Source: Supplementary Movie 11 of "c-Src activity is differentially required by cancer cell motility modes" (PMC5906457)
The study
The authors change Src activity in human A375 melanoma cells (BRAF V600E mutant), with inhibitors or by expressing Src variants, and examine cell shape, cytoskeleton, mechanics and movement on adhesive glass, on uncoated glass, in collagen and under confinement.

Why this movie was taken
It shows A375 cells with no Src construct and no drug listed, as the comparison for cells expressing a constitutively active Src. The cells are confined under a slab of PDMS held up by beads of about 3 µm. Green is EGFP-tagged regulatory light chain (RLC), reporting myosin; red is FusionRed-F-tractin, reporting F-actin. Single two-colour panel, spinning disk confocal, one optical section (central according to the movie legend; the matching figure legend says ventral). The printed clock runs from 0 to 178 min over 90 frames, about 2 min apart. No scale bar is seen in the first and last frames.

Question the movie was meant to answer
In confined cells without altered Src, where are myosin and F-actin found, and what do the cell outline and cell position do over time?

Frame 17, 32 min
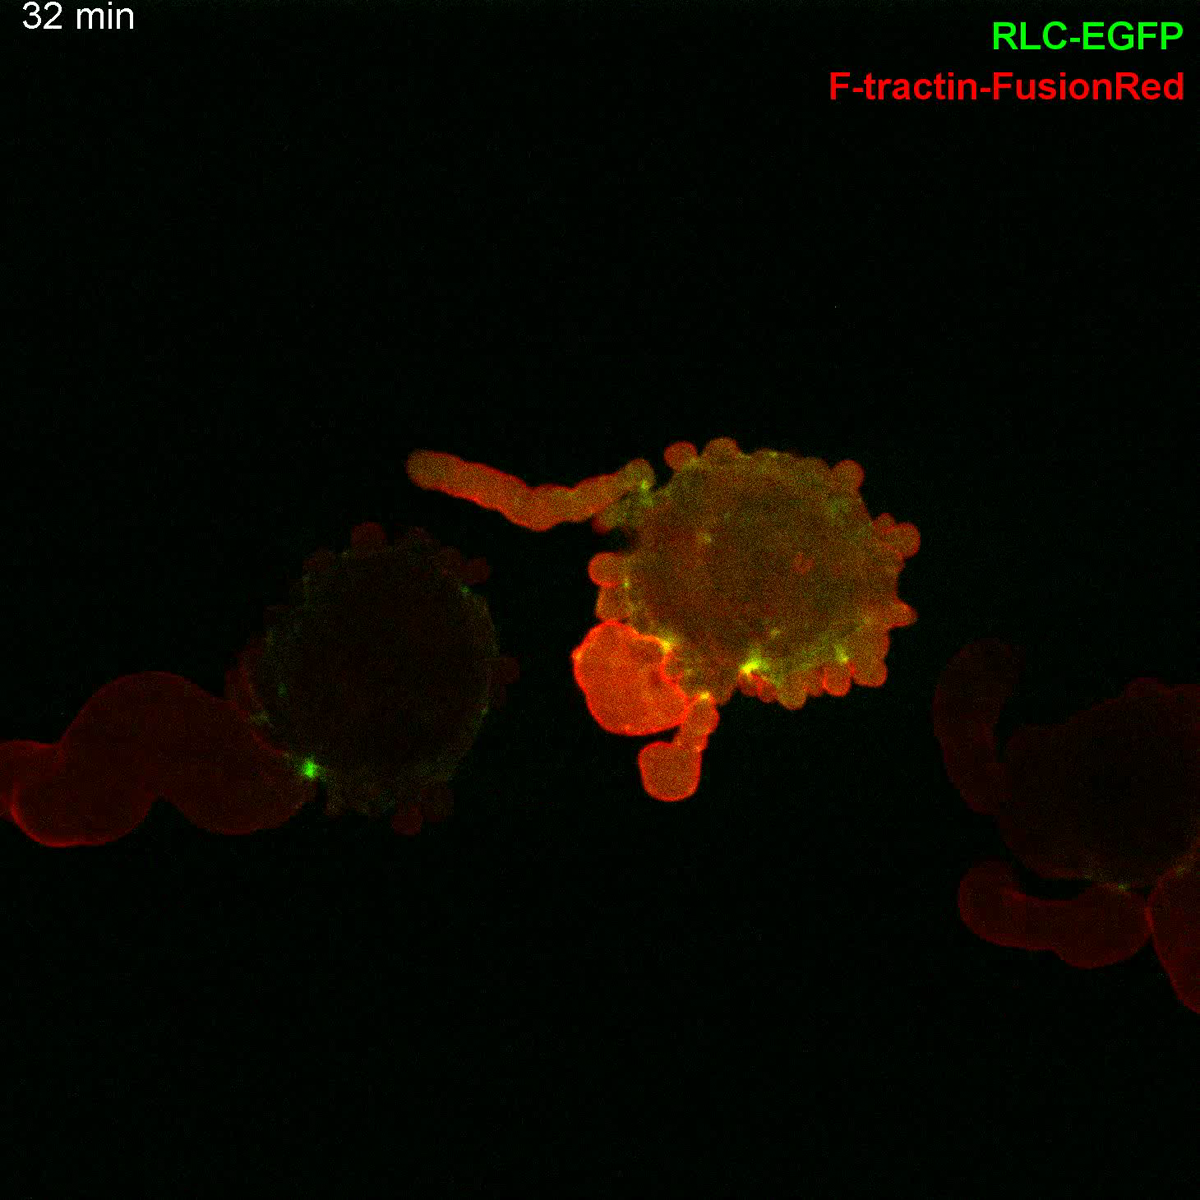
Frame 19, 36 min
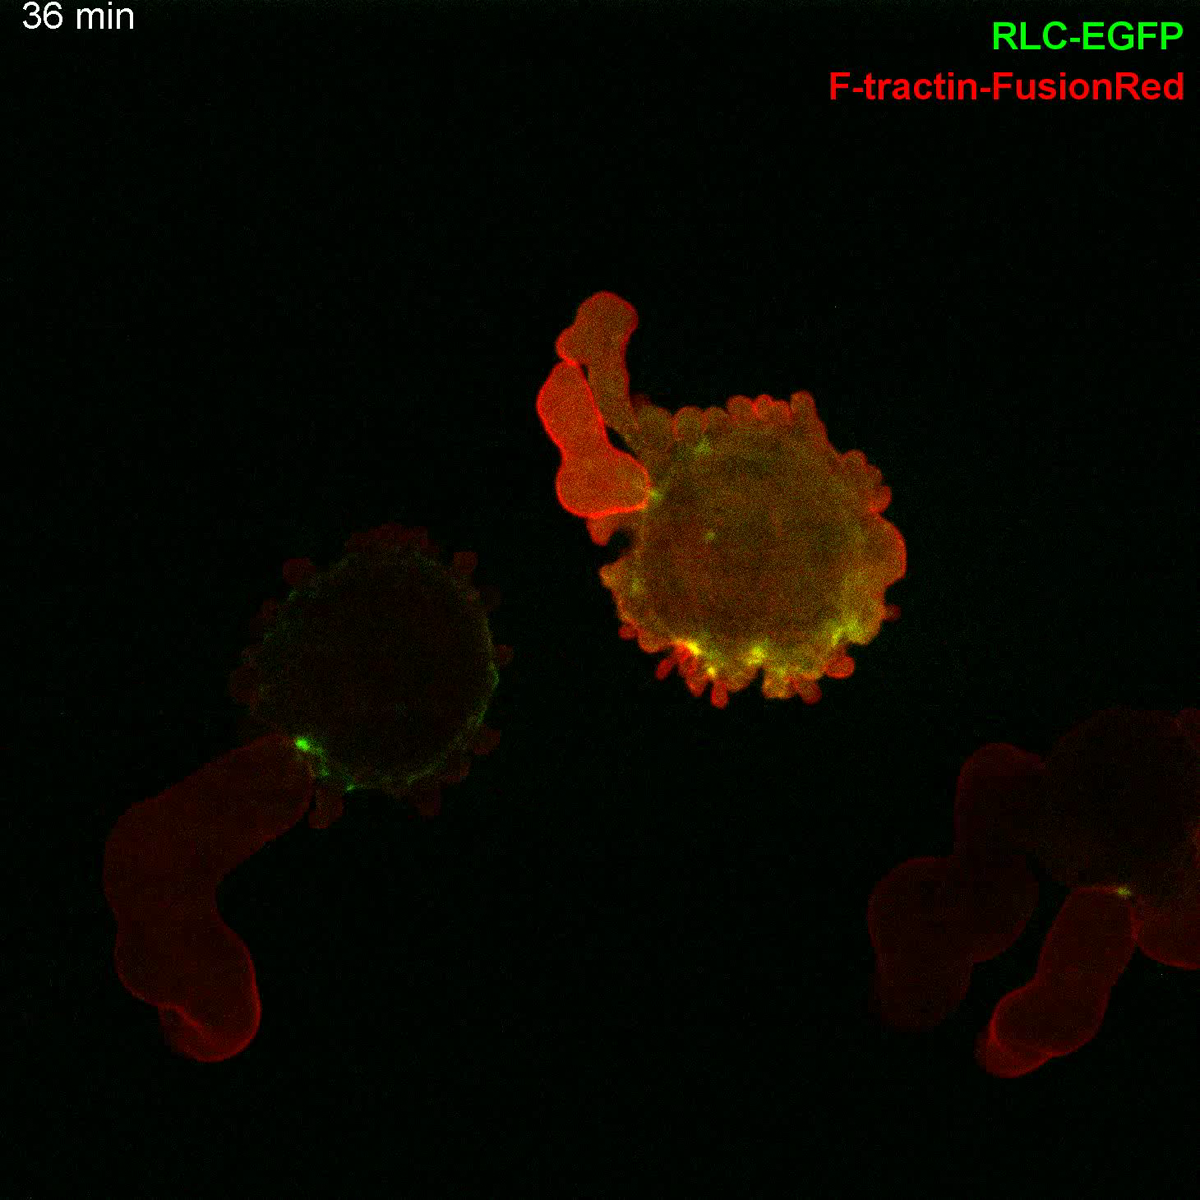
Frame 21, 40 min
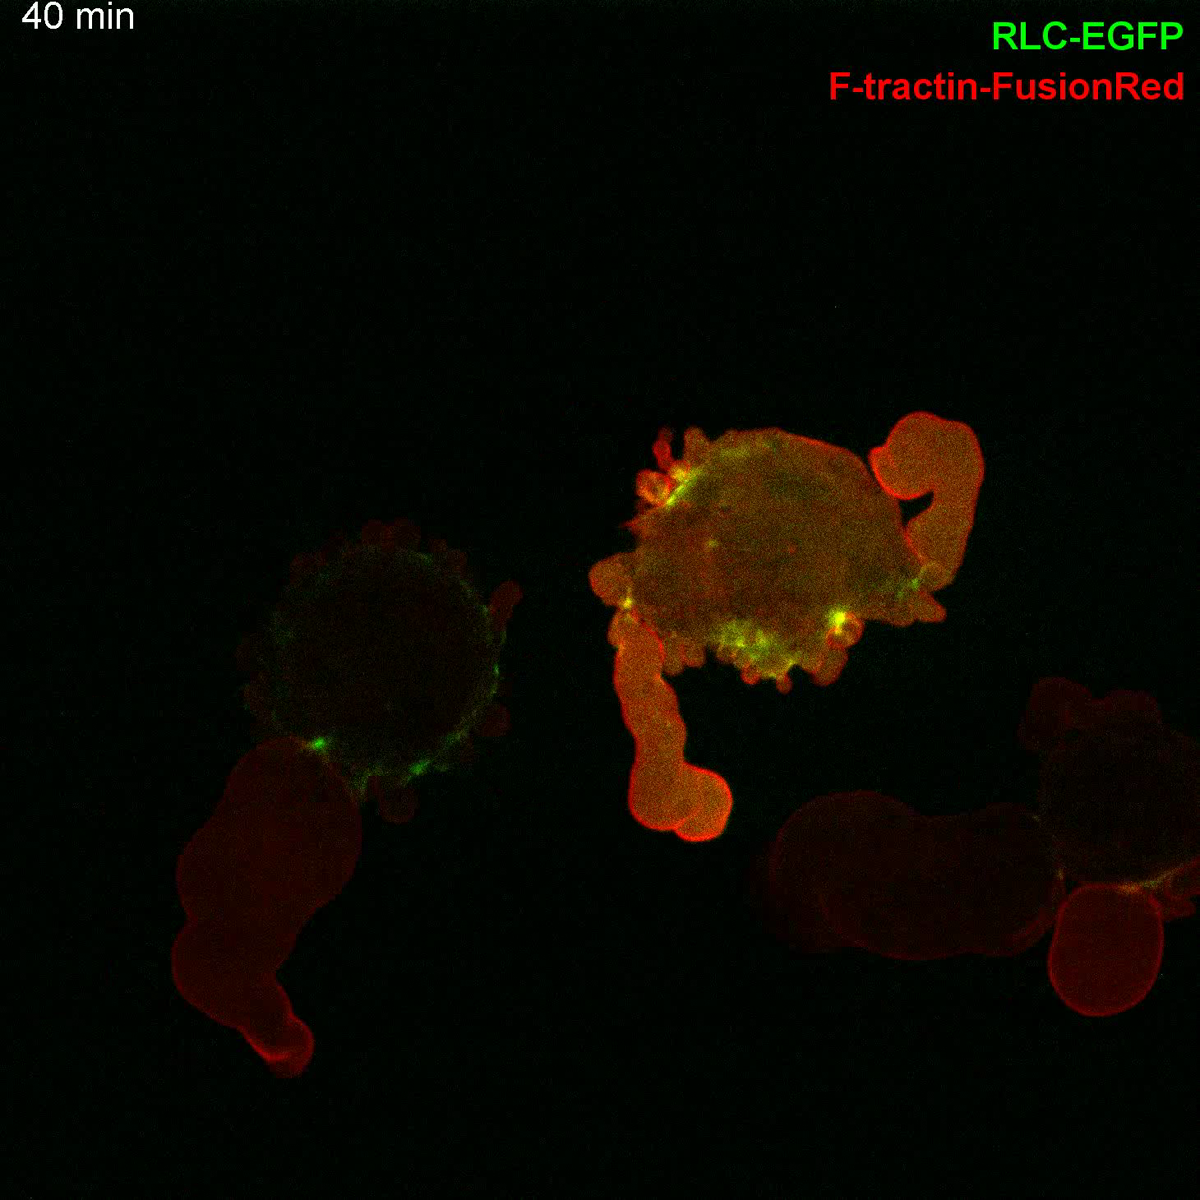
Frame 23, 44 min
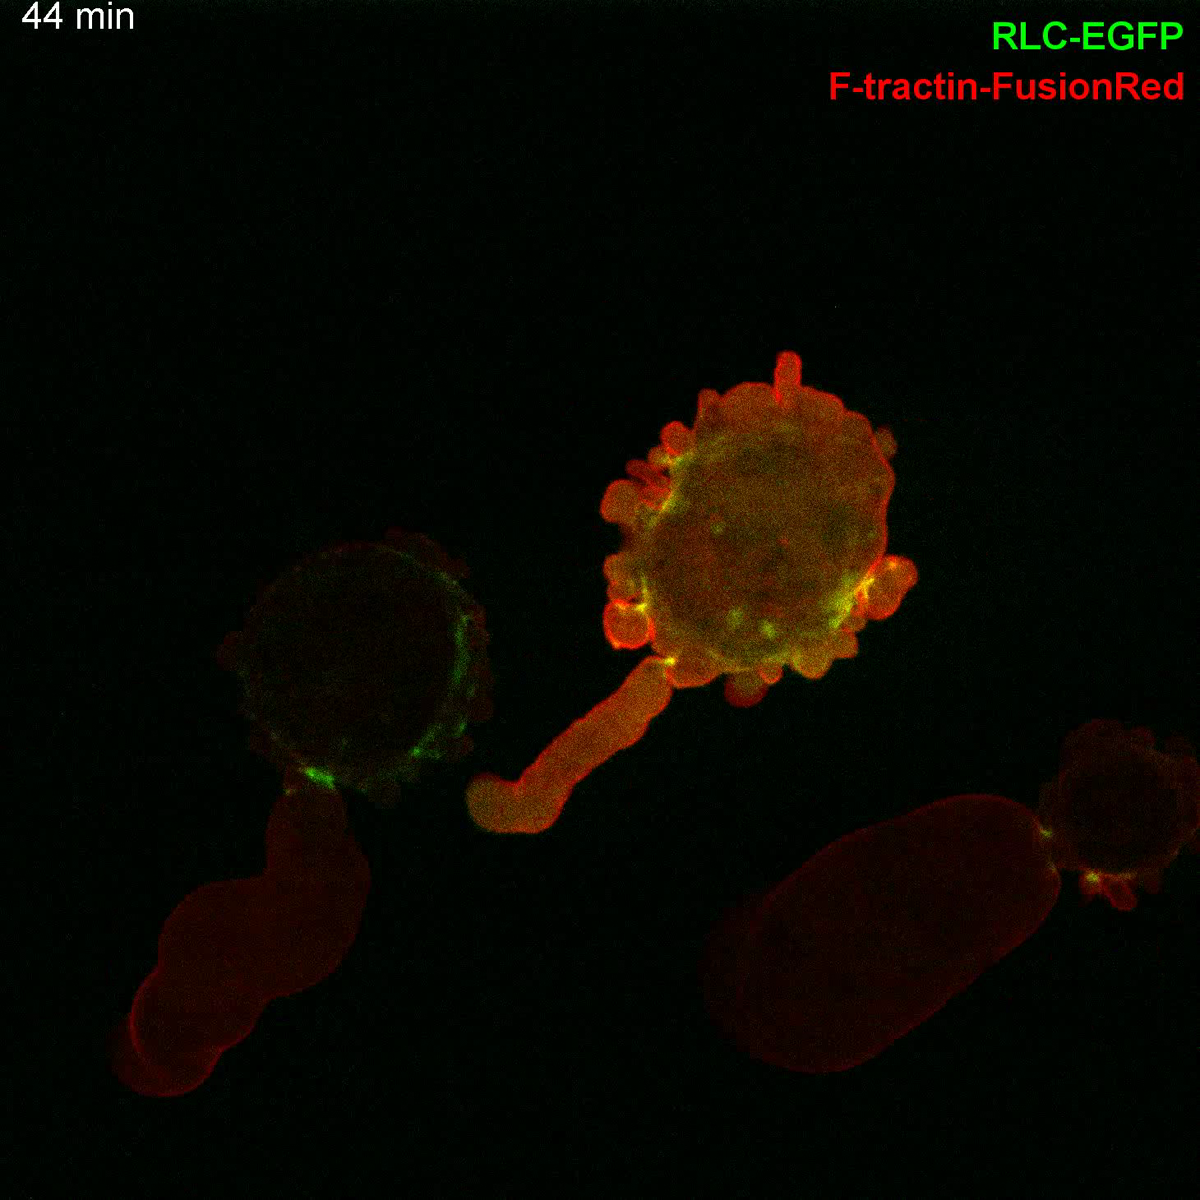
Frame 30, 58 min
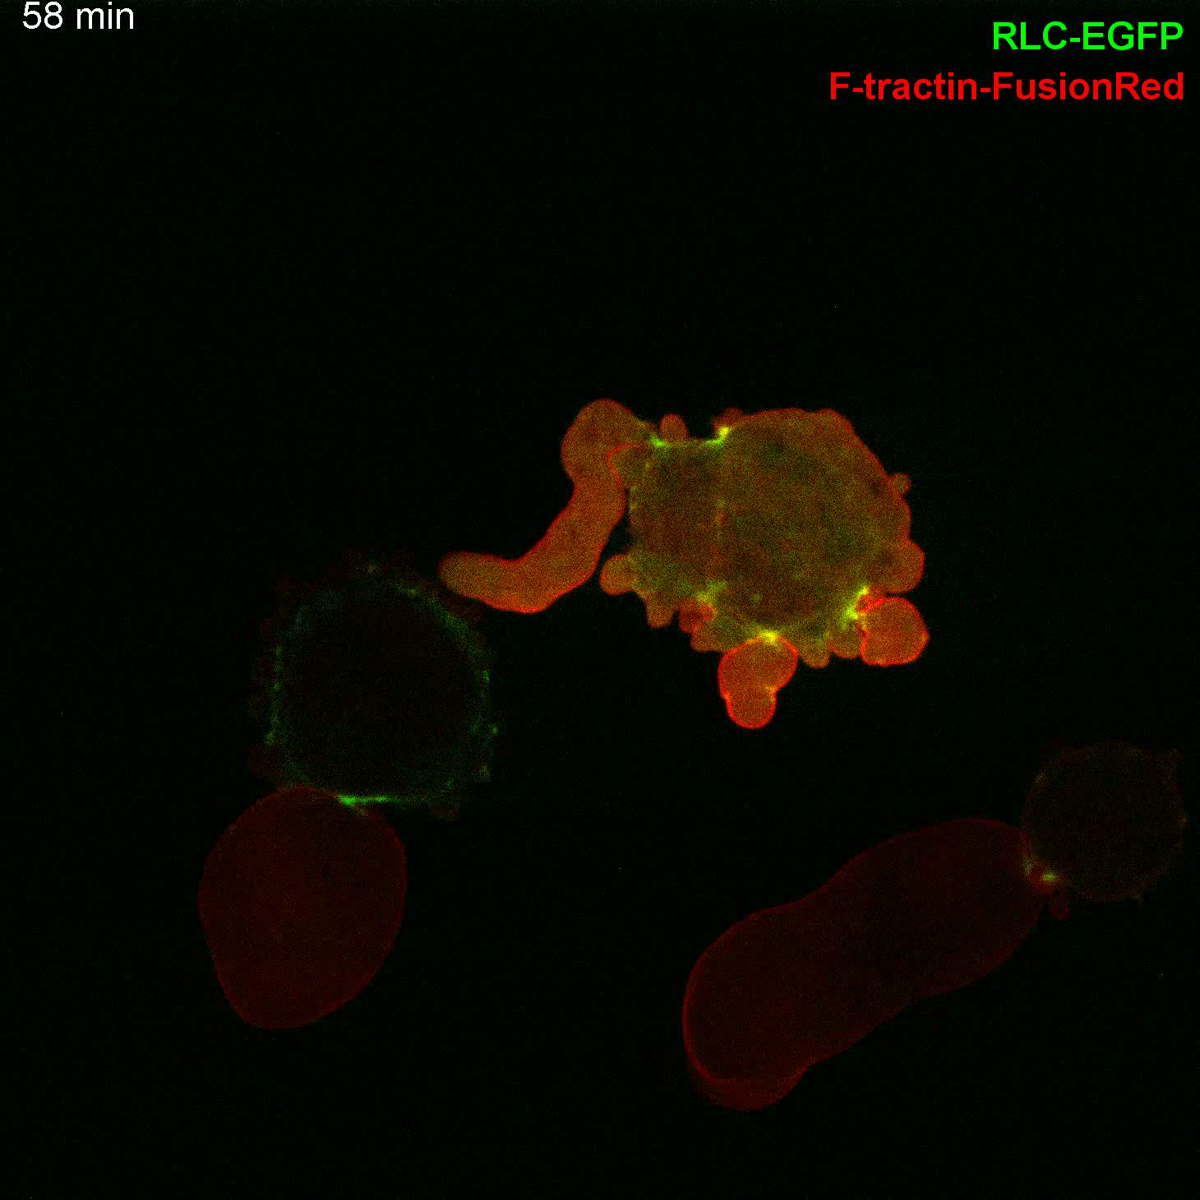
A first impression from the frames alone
Large blebs and body movements of all three cells share a directional bias after the first 20-40 min. Seen: early large blebs point in many directions. After about 40 min the central cell's long blebs open mostly on the side facing the left neighbour or on the lower flank, rarely on the opposite side. From about 22 min the left cell's main blebs lie on its outer and lower sides. The edge cell's leader bleb points toward the same lower, outer direction. Both cells that move shift broadly that way. The notes treat each cell's direction as independent. Inference: a shared external bias is possible, such as a slope in slab height, slow fluid or slab creep, or a chemical gradient. Fluid or slab creep could carry weakly adhering cells passively while the central one stays held. Chance alignment of three cells is also possible.

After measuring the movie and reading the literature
Three confined cells share one blebbing direction
After the first 20-40 minutes, three melanoma cells squeezed under one slab grow their largest bulges mainly toward the lower left, and two of the three travel that way, but they do not turn or move in step, and one field of three cells cannot tell a shared cue from chance.

Cells squeezed to about 3 µm push out large blebs, and a stable "leader" bleb can carry the cell. The first reader saw three cells in this control field favour one side and suspected an outside cue. The tests that would settle the cause (gap-height map, many cells per chamber, rotated chamber, inert particles in this field) cannot be run here, so the cause is untested.

The pattern is there, in 3 of 3 cells of one field. The central cell's large blebs first attach in scattered directions (R 0.36, frames 1-11), then around -152 degrees, lower left (R 0.61, frames 21-90). The left cell's bleb mass points to -129 and the edge cell's to -156. Two of three cells travel, to -146 and -139. Three random axes agree this closely with p = 0.017, before allowing for picking by eye.

Bleb-frames are not independent, so I counted episodes. Of the largest, 15 of 16 in the central cell and 22 of 28 in the left cell face lower left; with all episodes the counts are 22 of 31 and 23 of 36, the latter not significant, and the left cell's result weakens with a looser linking rule. So the bias is mainly in which bleb grows large. The edge cell keeps one leader bleb and counts about once; entering from the right border, it stays in view only by going left.

Once each cell's mean is removed, bleb directions and velocities do not vary together after frame 20, although a planted half-share is found. From frame 1 the central and left cells do correlate (0.33), perhaps because both go from scattered to biased. The left cell first moves down, then left; the central cell stays put. This excludes whole-field drift and strong synchronous steering, not a fixed slope in height or friction.

Other confined movies follow one main cell, so alignment cannot be repeated. One of three lone cells clearly became one-sided (S9, R 0.05 to 0.94); S8 and S13 did not clearly. Two of three also travelled lower left, which counts against pure chance; S9 did not.

The source paper measures persistence cell by cell; none of the confinement figures or supplements compares neighbours. Travel toward the leader bleb is known. Confined cells polarising spontaneously, or along an imposed friction gradient, is known. What is left is an agreement between three neighbours. I favour independent polarisation plus chance and selection (60 %), with a static chamber cue the main rival (23 %).

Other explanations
1. Static shared cue (gap-height slope, friction or coating difference, chemical gradient), about 23 %. For: common mean in 3 of 3 cells; 4 of 5 tracked travelling cells over four movies (left, edge, S8, S13, not S9) went between -138 and -146; cells are drawn in by lifting one side of the slab opening (link to asymmetry is inference); confined non-adherent cells can follow a friction gradient. Against: S9 went to +25; Fig. 6F tracks go many ways, though more go left by eye. Whether movies share chamber orientation is unknown.
2. Cell-cell geometry, about 14 %: central and left cells start close, the left one leaves, the central one blebs toward it. For: central bias faces the left neighbour; early C-L correlation. Against: central bias persists as the left cell moves away (R 0.65, frames 71-90); the edge cell does not fit; unlabelled cells would be invisible.
3. Passive carriage by fluid or slab creep, about 3 %. Against: central cell holds position, velocities uncorrelated. In S13, another chamber, specks show no mean shift over 2 min (0.1, 0.1 px, s.e.m. 0.6; 1839 pairs), but over 30 min a small one toward lower left (-2.6, -1.8 px, s.e.m. about 1), far below cell travel. That test pairs specks without linking tracks and had no planted control, so it is weak. A selective drag on two loosely held cells is not directly tested.
4. Stage drift, bleaching, segmentation: stage drift rejected by the stationary central cell; left-cell red nearly bleaches away after about frame 70, leaving 9 left-cell bleb-frames.

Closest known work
Nearest: PMC5906457 (source, opened): same cells and slab; persistence measured per cell. 
PMC12019219 (opened, passages): confined, blebbing, focal-adhesion-independent cells polarise spontaneously either way without a gradient and migrate up an imposed stiffness or friction gradient; tests flow with fluorospheres. Same idea as the static-cue rival; differs in cell type, channels and imposed gradient. 
PMC4522647 (opened, passages): A375 cells under agar migrate in the direction of the leader bleb. 
PMC9053814 (opened, passages): same slab method, mobile and non-mobile leader-bleb cells. 
PMC5051935 and PMC4328143 (search abstracts only): chemical steering of blebs under confinement; contractility fluctuations starting stable-bleb polarity.
Left as new: only the measured agreement of three neighbouring cells in one field, cause unknown.

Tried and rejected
Whole-field drift (central cell fixed, velocities uncorrelated). Strong synchronised steering. A check returned no output, replaced by a check. Other-movie masks in checks were faulty (S8 too wide, S9 noise to the right) and are superseded by; there the S13 rise to 0.72 fell to 0.49, and in the S8 overlay the late inscribed body sits on the leader bleb, so S8's late angles and end displacement are approximate. Edge-cell neck angles vary with the fitted circle, so the bleb centroid was used. S10 and S12 were viewed, not measured.

